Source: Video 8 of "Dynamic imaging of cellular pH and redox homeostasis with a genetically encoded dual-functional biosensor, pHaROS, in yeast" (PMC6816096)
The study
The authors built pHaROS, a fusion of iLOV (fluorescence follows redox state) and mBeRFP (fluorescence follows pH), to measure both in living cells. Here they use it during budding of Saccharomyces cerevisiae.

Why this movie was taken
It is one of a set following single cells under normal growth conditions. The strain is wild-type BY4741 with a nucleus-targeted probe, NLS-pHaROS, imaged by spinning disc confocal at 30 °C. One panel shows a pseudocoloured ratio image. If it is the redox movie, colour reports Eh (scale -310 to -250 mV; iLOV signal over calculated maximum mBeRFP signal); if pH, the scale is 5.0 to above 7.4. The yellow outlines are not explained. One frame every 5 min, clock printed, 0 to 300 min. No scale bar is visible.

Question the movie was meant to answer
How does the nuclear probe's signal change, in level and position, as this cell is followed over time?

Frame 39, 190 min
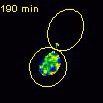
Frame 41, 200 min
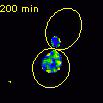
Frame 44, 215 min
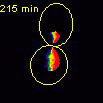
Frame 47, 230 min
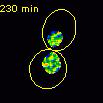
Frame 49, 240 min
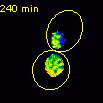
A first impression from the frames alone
The nucleus stays astride the neck for about 110 min without clear division. In the frames, probe first enters the bud at 190 min, about 185 min after the bud appears. The two lobes are visibly joined at 250, 265 and 280 min and are never clearly separate by 300. No second bud is outlined in 295 min, so the cytoplasmic cycle may be held as well as the nuclear one. The notes record that a normal cell from the same study entered its bud 65 min after budding and had two nuclei 5 min later. In other work, DNA-damage arrest and anaphase-promoting-complex block both leave nuclei across the neck. Here the cell is wild-type and no drug is reported. A spontaneous or light-induced checkpoint arrest is inference. The study apparently describes movies of a cell that cannot finish mitosis, so the stall is known to the authors but its cause is not given.

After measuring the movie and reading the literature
Yeast nucleus stuck between mother and bud
In one filmed yeast cell the nucleus entered the bud about two hours late, took about an hour to become evenly shared across the narrow neck, and had not moved apart like a normal divided pair when filming ended; the authors themselves show this cell as one that cannot finish mitosis.

The tests that would settle this finding, a DNA or spindle marker, a nuclear-envelope marker, a dark control and a count of stalled cells, are missing. The evidence is one cell in two channels, and the second channel partly contradicts the first.

A budding yeast nucleus normally crosses the neck and divides within minutes. In the paper's reference cell it enters the bud at 70 min and is two well-spaced bodies at 75, in both channels (Fig 6).

Here the bud appears at 5 min and stops growing by about 85, yet the nucleus reaches it only at 190-195. The bud's share of nuclear area then climbs from 0.17 at 200 min to 0.52 at 255 and stays near one half to 300. So 'stays astride' hides an hour of filling and a 45-min plateau. Projected nuclear area more than doubles.

Whether the lobes remain joined is less certain. In the pH movie a bridge survives removal of outline pixels in 11 of 11 frames from 250 to 300 min. In the Eh movie of the same cell it is absent in 5 of those 11, including 300 min. Control frames after division are dark at the neck in 14 of 14, with larger gaps. The published merge, which has no drawn outline, shows the lobes tapering into the neck with a faint link at 240 and 270 min, but too dim to call at 300. Lobe spacing, about 30 px, overlaps the divided control. Late completion of division, near the neck, therefore stays possible (about 25%).

The movie is almost certainly Video 7, pH, not Video 8: its blue-green frames match the row labelled pH in Fig S13C.

The interpretation is partly supported. A long G2/M delay followed by incomplete or very slow division fits best (about 65%). Cdc20 depletion leaves the envelope equally in mother and bud, KP1019 damage gives RAD9-dependent arrest with bow-tie nuclei, mid-M delay enlarges the nucleus, and untreated wild-type mothers can missegregate for hours, mostly when old. But this probe marks nucleoplasm, so chromosome state and checkpoint activity are untested. Light damage is plausible because dose accumulates, but no dose or dark control is given.

The authors already present this cell as unable to finish mitosis and leave the cause open. Only the filling kinetics are added here, with no independent repeat. Interest is low.

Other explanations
State of the nucleus:
1. Slow or failed late anaphase, chromosomes already apart but fission or mitotic exit blocked (about 30%; it is one form of the best reading). For: equal lobes and rising spacing. Undecided: no DNA marker.
2. Nuclear division did finish, late, near the neck, and the pH bridge is blur or mask spread (about 25%). For: Eh width 0 in 5 of 11 frames at 250-300, gap 10 px at 300, dim merge at 300. Against: pH bridge in 11 of 11 frames, faint merge link at 240 and 270, gaps smaller than in the control.
Cause, if stalled (all untested):
3. Cumulative light damage (about 35%). For: 488 and 561 nm every 5 min; photomorbidity follows cumulative dose. Against: dose unknown, no dark control, the normal cell divided under presumably similar imaging.
4. Spontaneous or age-related DNA-damage checkpoint event (about 30%). For: such missegregation occurs in untreated wild-type mothers, rarely when young. Against: there most chromatin enters the bud; age here unknown.
5. Sensor burden or redox/pH stress (about 15%). For: Eh colour is towards the oxidised end in most frames. Against: causality untested.

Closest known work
Nearest: PMC6816096 (source, opened), same cell and same conclusion; only filling kinetics are left as new.
PMC5365125 (opened, passages): Cdc20 depletion, envelope spans the neck about equally while chromatin transits back and forth. Same shape; imposed block, chromatin and spindle markers.
PMC4572706 (opened, passages): KP1019, RAD9-dependent arrest, DYN1-dependent bow-tie nuclei. Same shape; drug. Under 10% of untreated large-budded cells are bow-tie, all with poles in both bodies (anaphase).
PMC6850777 (opened, passages): untreated wild-type mothers, missegregation across the neck lasting minutes to hours. Same kind of spontaneous event; mostly in old cells, chromatin mainly into the bud.
PMC9375157 (opened, passages): mid-M delays enlarge and reshape the nucleus.
PMC7718758 (opened, passages): cumulative-dose photomorbidity; growth rate, not nuclear position.

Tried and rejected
Using mask gaps alone as proof of division, or the mask bridge alone as proof of continuity: both rejected, since the two channels of one cell disagree. Bridge as drawn outline only: rejected by removing outline-coloured pixels; the outline-free merge supports a faint link at 240 and 270 but not clearly at 300. Nuclear position within the outline: not used, since at 0 min the nucleus sits on opposite sides in the two movies. Colour level: pH-movie index 0.51 after 190 min v 0.39 before, scatter 0.10-0.14, with misregistered frames; not interpreted. Single-frame area steps: noise, since area tracks agree overall (r = 0.93) but frame-to-frame changes do not (r = 0.00). Backward transits: no lasting reversal at 5-min sampling; faster transits would be missed.

